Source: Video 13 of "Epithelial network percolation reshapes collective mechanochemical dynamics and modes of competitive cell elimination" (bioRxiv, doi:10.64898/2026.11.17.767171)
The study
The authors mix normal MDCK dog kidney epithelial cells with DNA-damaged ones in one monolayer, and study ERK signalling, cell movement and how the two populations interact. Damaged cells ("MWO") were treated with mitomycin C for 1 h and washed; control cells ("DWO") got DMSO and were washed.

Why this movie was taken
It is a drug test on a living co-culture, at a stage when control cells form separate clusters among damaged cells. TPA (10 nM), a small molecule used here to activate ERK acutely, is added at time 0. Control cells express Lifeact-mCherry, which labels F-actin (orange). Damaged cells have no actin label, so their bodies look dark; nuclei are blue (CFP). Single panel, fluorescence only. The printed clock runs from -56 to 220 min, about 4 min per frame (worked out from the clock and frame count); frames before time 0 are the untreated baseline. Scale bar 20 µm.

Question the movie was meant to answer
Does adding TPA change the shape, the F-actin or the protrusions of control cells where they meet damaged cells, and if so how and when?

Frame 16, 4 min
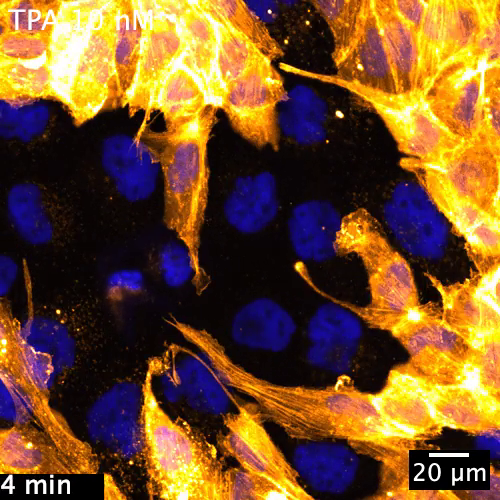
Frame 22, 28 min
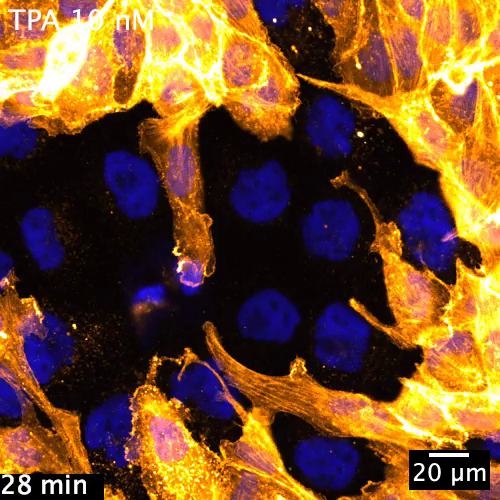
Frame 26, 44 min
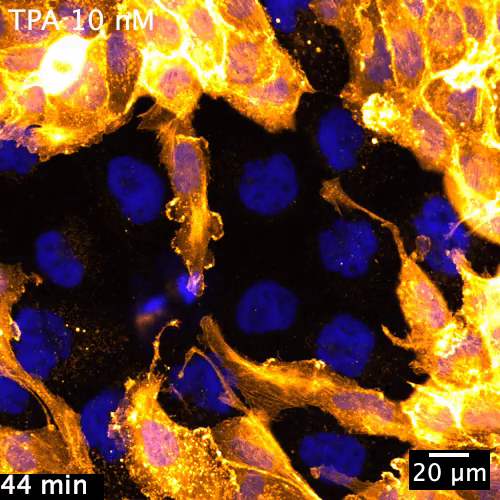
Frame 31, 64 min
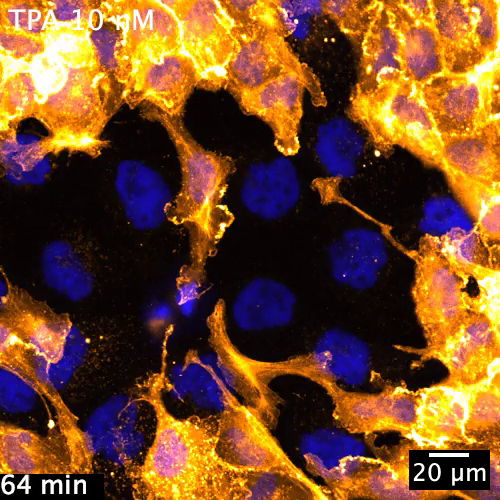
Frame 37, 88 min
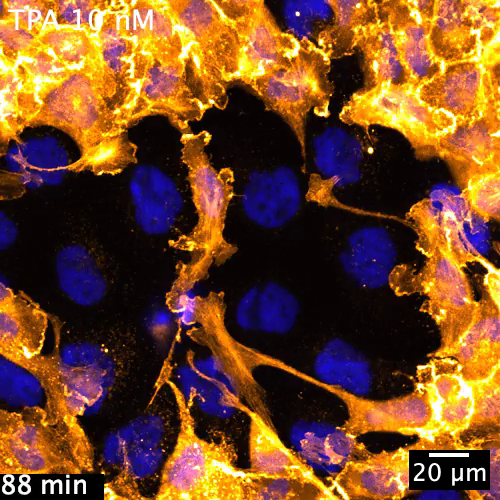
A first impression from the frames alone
One bath addition gives a two-step ruffling response: some border cells at 8-20 min, cluster interiors only by about 60-90 min. Seen: a few border cells on separate clusters ruffle at about 8-20 min. Straight junctions and parallel fibres persist inside the clusters until about 60-90 min, when folded, scalloped actin takes over. Established: phorbol esters act on PKC within minutes, so drug arrival alone does not easily explain an hour's lag. Inference: tight junction-bearing interior cells may be mechanically or biochemically held back, a signal may pass inward from the free edge, or interior ruffling may need slow junction loosening or new transcription. Free edges may also simply make ruffles easier to see.

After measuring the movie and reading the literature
Most new ruffling starts an hour after drug
In the one TPA movie, a few normal kidney cells at cluster edges ruffle within about 4-24 minutes of the drug, but most of the rise in actin movement, near the edges as well as deeper in two of two clusters followed, comes only about 45-80 minutes after it.

What could not be tested comes first. There is one TPA movie, no vehicle or inhibitor movie, no z information and no per-cell blind score. The timing is measured; the cause is not.

The claim was that border cells ruffle at 8-20 min and interiors only by 60-90 min.

The late step is clear. In 2 of 2 clusters followed, junctions stay straight and fibres parallel to about 40 min. Fibres then fade, junctions scallop, and bright folds spread from 44-52 min on the right and 52-76 min above. Activity more than 12 um from an edge is 0.91 of baseline at 8-28 min (0.82-0.99), 1.33 at 52-68 and 1.65 at 72-92. Slow focus drift cannot be fully excluded.

The early border step is real but small. Three border cells picked by eye ruffle at 4-24 min, while two others ruffled before or at drug addition. Rim activity is 1.08 of baseline at 8-28 min (1.00-1.18). Still, the rim starts earlier (20% of its rise at 12 vs 52 min) and leads by 0.27 of the final rise (0.11-0.42); the lead is gone by 52-68 min.

So the edge-then-interior reading needs narrowing. Most of the rim rise is late too, with half-rise at 68-72 min in all bands, though the outermost interval is 16-80 min. At least two border sites switch only at 40-76 min. Single tiles show no distance trend (Spearman 0.05), but only 12 of 117 are near the edge.

EGF in the matching movie does not show the quiet interior: 1.26 of baseline at 8-28 min (1.16-1.37). The contrast is limited. Later intervals overlap with TPA, EGF single-tile onsets are late and scattered, and texture straightness falls under EGF as well in some bands.

The likeliest account (0.4) is a slow field-wide loss of fibres and straight junctions that lets folded ruffles form, on top of existing edge activity. PKC and junction gating are inferred. Interior restraint (0.2) and visibility (0.2) remain live. The nearest opened paper, PMC2685374, shows PKC activators remodelling epithelial junctions over hours; only the live timing and its spatial pattern remain as new.

The paper reports ruffling and lamellipodia after TPA with before/after images. In what I read there is no timing and no edge/interior or EGF comparison. The useful next step is z-resolved TPA imaging with MEK and PKC inhibitors, scored per cell.

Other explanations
1. Restraint specific to interior cells (tight junctions, tension; the first reader's lead). For: rim lead 0.27 (0.11-0.42) at 8-28 min; start 12 vs 52 min. Against: at least 2 late border sites; no edge-first order in single tiles, though that test is weak. Untested directly. 0.2.
2. Visibility and baseline: ruffles stand out against black, 2 border cells ruffled before or at drug addition, interiors are partly saturated. For: checks. Against: interior change under EGF was detected early by the same measure. Main cause of the two-step look 0.2; does not explain the late step.
3. Slow delivery or a threshold at 10 nM crossed cell by cell. For: border onsets range from 4 to 76 min. Against: early responders, if they are drug responses. 0.1.
4. Signal passing inward from the edge. Against: no distance trend (weak test), both clusters switch together. Not excluded. 0.05.
5. Focus or stage change. For: slow sharpness drift. Against: new folded structures keep moving for over 2 h and neighbouring nuclei stay recognisable. 0.05.
New transcription is not separated from the best explanation.

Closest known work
Nearest opened: PMC2685374. PKC activators (0.1-1 uM octylindolactam-V or TPA) on confluent HPAF-II; junction disassembly shown at 3-5 h, phospho-myosin up at 1-3 h; it says MDCK is widely used for phorbol-induced junction disruption. Same: slow actin/junction remodelling by this drug class. Differs: fixed cells, no free edge, rounding rather than ruffling. Left as new: only the minutes-scale timing and its edge/interior pattern in one live MDCK co-culture field.
PMC3459943 (opened): EGF on MKN1 gives ruffles 'almost instantaneously', lamellae within 5 min, stress fibres persist. No TPA.
PMC6764804 (opened): edge but not bulk keratinocytes activate PLCg1 on immobilised EGF; losing tight junctions alone did not release the bulk. Same: edge/bulk difference under a uniform stimulus. No phorbol.
PMC9855102 (keyword passages only): PMA changes actin in Caco-2; no ruffle time course found. PMC3978357 (abstract; a check no match): TPA moves PKC gamma to the membrane within 10 min in HeLa.
From memory, unverified: older work on TPA, stress fibres and ruffling in MDCK; the id tried is not in the open collection, so it may already report this timing.

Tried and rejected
Edge energy and unregistered frame difference by band: confounded by motion and pre-drug drift; replaced by block-matched tiles. Single-tile onsets: TPA 11 of 117 tiles never cross, no distance trend; EGF 42 of 131 never cross, medians 60-100 min, Spearman 0.35, p=0.0009, which does not match the 8-16 min band-average starts, so single-tile onset is not reliable and EGF speed rests on averages only. EGF rim at 8-28 min is 1.08 (1.00-1.16), barely above baseline. Splitting thin cells from thick-cluster rims: start intervals 12-80 and 8-60 min, so shape, junction content and edge position cannot be separated. EGF share-of-final-rise: unusable, final rise too small. EGF field has few deep tiles at some times, different geometry, and its shift at drug addition was not measured. Nine literature searches found no direct MDCK phorbol ruffling time course. No further analysis was run for this revision: the tool budget was spent.

